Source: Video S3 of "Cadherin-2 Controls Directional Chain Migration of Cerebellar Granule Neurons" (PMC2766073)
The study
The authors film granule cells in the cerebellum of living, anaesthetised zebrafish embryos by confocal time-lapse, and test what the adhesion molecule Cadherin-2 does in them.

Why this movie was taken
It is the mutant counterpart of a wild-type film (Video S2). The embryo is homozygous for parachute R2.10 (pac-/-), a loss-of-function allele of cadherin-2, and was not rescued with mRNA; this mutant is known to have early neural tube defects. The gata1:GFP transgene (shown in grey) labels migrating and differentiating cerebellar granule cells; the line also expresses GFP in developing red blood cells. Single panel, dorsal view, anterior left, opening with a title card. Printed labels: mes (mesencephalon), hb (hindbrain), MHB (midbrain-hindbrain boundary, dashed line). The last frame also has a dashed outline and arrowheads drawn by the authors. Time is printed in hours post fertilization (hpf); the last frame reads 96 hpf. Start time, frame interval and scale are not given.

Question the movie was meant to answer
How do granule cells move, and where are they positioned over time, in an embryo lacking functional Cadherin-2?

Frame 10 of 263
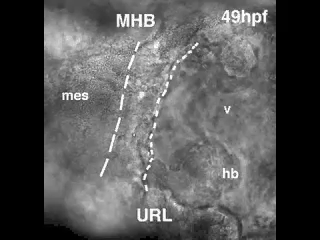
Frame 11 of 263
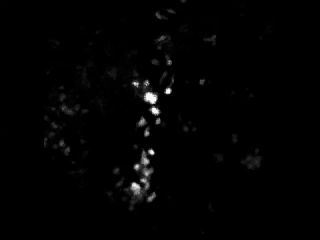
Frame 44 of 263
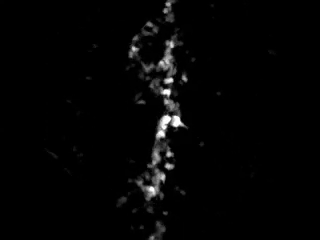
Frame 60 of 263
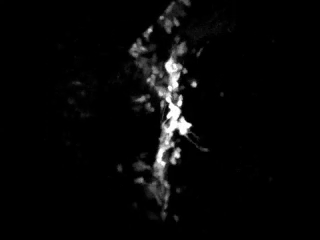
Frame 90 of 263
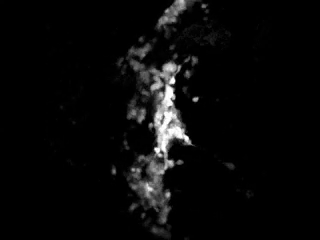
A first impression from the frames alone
A dim cell may make a round trip: out into the hindbrain, then back to the cluster along a process. Seen: a dim rounded body stands behind the bright group at frame 30 and lies progressively farther into the hindbrain at frames 38, 44 and 52. By frame 60 a forked process from the cluster reaches its position. At frames 67-75 a brighter spindle-shaped soma lies nearer the cluster on the same path, and by frames 89-97 it is at the cluster's rear edge. Inference: if this is one cell, it left, reversed and returned after contact, either crawling along the process or being pulled in. The earlier notes treated the dim body as already lying there and did not report its outward movement. In other systems, cells can reverse after contact or be reeled in by protrusions; here that happens, if at all, without functional Cadherin-2. Alternatives are two different cells crossing in projection, or a soma moving out along its own leading process.

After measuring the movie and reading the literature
A stray mutant neuron's return is not proven
In one zebrafish embryo lacking Cadherin-2, one labelled cell leaves its group, stops, and begins to shift back when a thin process from the group appears to touch it, but the film jumps in brightness just when it would have returned, so the cell later seen at the group may be a different one.

What would settle this, following one cell in depth through frames 60-66, cannot be done: only projections are available. One departure and one apparent contact were seen, in one embryo; no completed return was followed without a break.

Granule cells normally leave the rhombic lip forwards, towards the midbrain. In this Cadherin-2 mutant one goes the other way. At frame 23 a bright cell sits on the rear of the central cluster; from frame 24 it is free, and by frame 45 it has gone 38 pixels into the hindbrain side, about 32 after drift correction. The cluster edge also advances, but the gap widens from about 5 to about 22 pixels. The outward trip is real, and its pace is ordinary for these neurons. The paper reports posterior movement in 11 of 28 rescued mutant cells.

The cell then pauses. A thin process grows from the cluster, bends towards it, and joins it in projection at frames 56-57. Over the next three steps the cell lengthens along the process and shifts 6-7 pixels back, against the drift. This is small, and whether the contact caused it is untested.

The rest of the return is not shown. Between frames 62 and 63 the picture loses 30% of its intensity, and other cells dim to 0.78. The round body disappears. A brighter spindle-shaped cell appears 16 pixels away, at the existing cluster tip, although other cells moved a median of 2.2 pixels. The spindle moves outward until frame 71, goes back, comes out again and is at the cluster edge by frame 89. That fits a cluster cell sliding along its own leading process better than a traveller arriving. The stray had also vanished at frame 47 and come back at 48, so disappearance need not mean return.

Some measurements go against this reading: the stray was already retreating and continuous with the process, no separate spindle is resolved at frame 62, and the faint spot left behind in frames 65-71 could be a growth cone. I put two different cells at 0.6, a complete round trip at 0.25, and neither at 0.15.

Another isolated rear body stayed out through frame 140. Nothing comparable was seen in spaced frames of S2, S5 and S8, a limited search.

The paper does not describe the event, but Fig 2M shows the rear process without comment, and the text describes an isolated wild-type cell joining a chain after contact. Turning towards filopodial contacts is known in neural crest, and approach of tethered cells in zebrafish islets. This is one event of a known kind.

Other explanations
A. Complete round trip by one cell (0.25). For: contact, lengthening and retreat in the right order; the body's loss coincides with the spindle's appearance. Against: needs a jump about 7 times the median step across a break, a doubling of brightness while other cells dim, then a renewed outward move.
B. Neither settled (0.15): the body dies, fades or merges in some other way.
C. Overlap at different depths without true contact (about 0.25; compatible with the main reading or B). For: projections; the body faded at f45-47 as at a stack edge. Against: the process bends towards the body, and shape change and retreat follow at once.
D. Body is a red blood cell or debris (under 0.1). For: the line marks erythrocytes; dim hindbrain specks exist. Against: attached to the cluster at f23, granule-cell brightness, steady slow travel.
E. Drift or growth alone (under 0.05 for the outward leg). Against: 32 px remain after drift correction and the gap widens.
F. Reeling-in versus crawling: cannot be separated; no force or cutting data.

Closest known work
Nearest: PMC2766073 (opened; the source). Same: posterior wandering of Cadherin-2-deficient granule cells, and an isolated paused WT cell that joins a chain on contact. Left as new: one unrescued mutant cell apparently touched by a long cluster process and shifting 6-7 px towards it; not a completed return.
PMC3367809 (opened, passages): neural-crest model whose Table 1 cites cells changing direction towards filopodial contacts and filopodia shortening or retracting; different cells, no Cadherin-2 test in the passages read.
PMC5818004 (opened, passages): zebrafish endocrine cells tethered by fine connections move closer together; not neurons, no prior departure described there.
PMC5055392 (opened, passages): Cadherin-2 needed cell-autonomously for collective facial motor neuron migration; no round trip in the passages read.

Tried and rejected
Blend and duplicate test: a third of the frames are repeats, no blending found. Drift: corrected, outward leg survives. Spindle tracking in a check locked onto the cluster and was discarded; blob positions from a check were used. The rear-escape counter on S2 and S3 mixed midline and in-cluster cells with strays, so no WT/mutant rate is claimed. Comparator: an isolated body at (187,79) f50, (194,84) f62, (194,96) f84, (202,105) f105, (207,111) f140 stayed out; detections at spaced frames linked by eye. So 0 of 2 isolated rear bodies is shown to rejoin. A long time gap at 62->63 is not supported by bystander steps, which does not by itself exclude a shift of imaged depth.

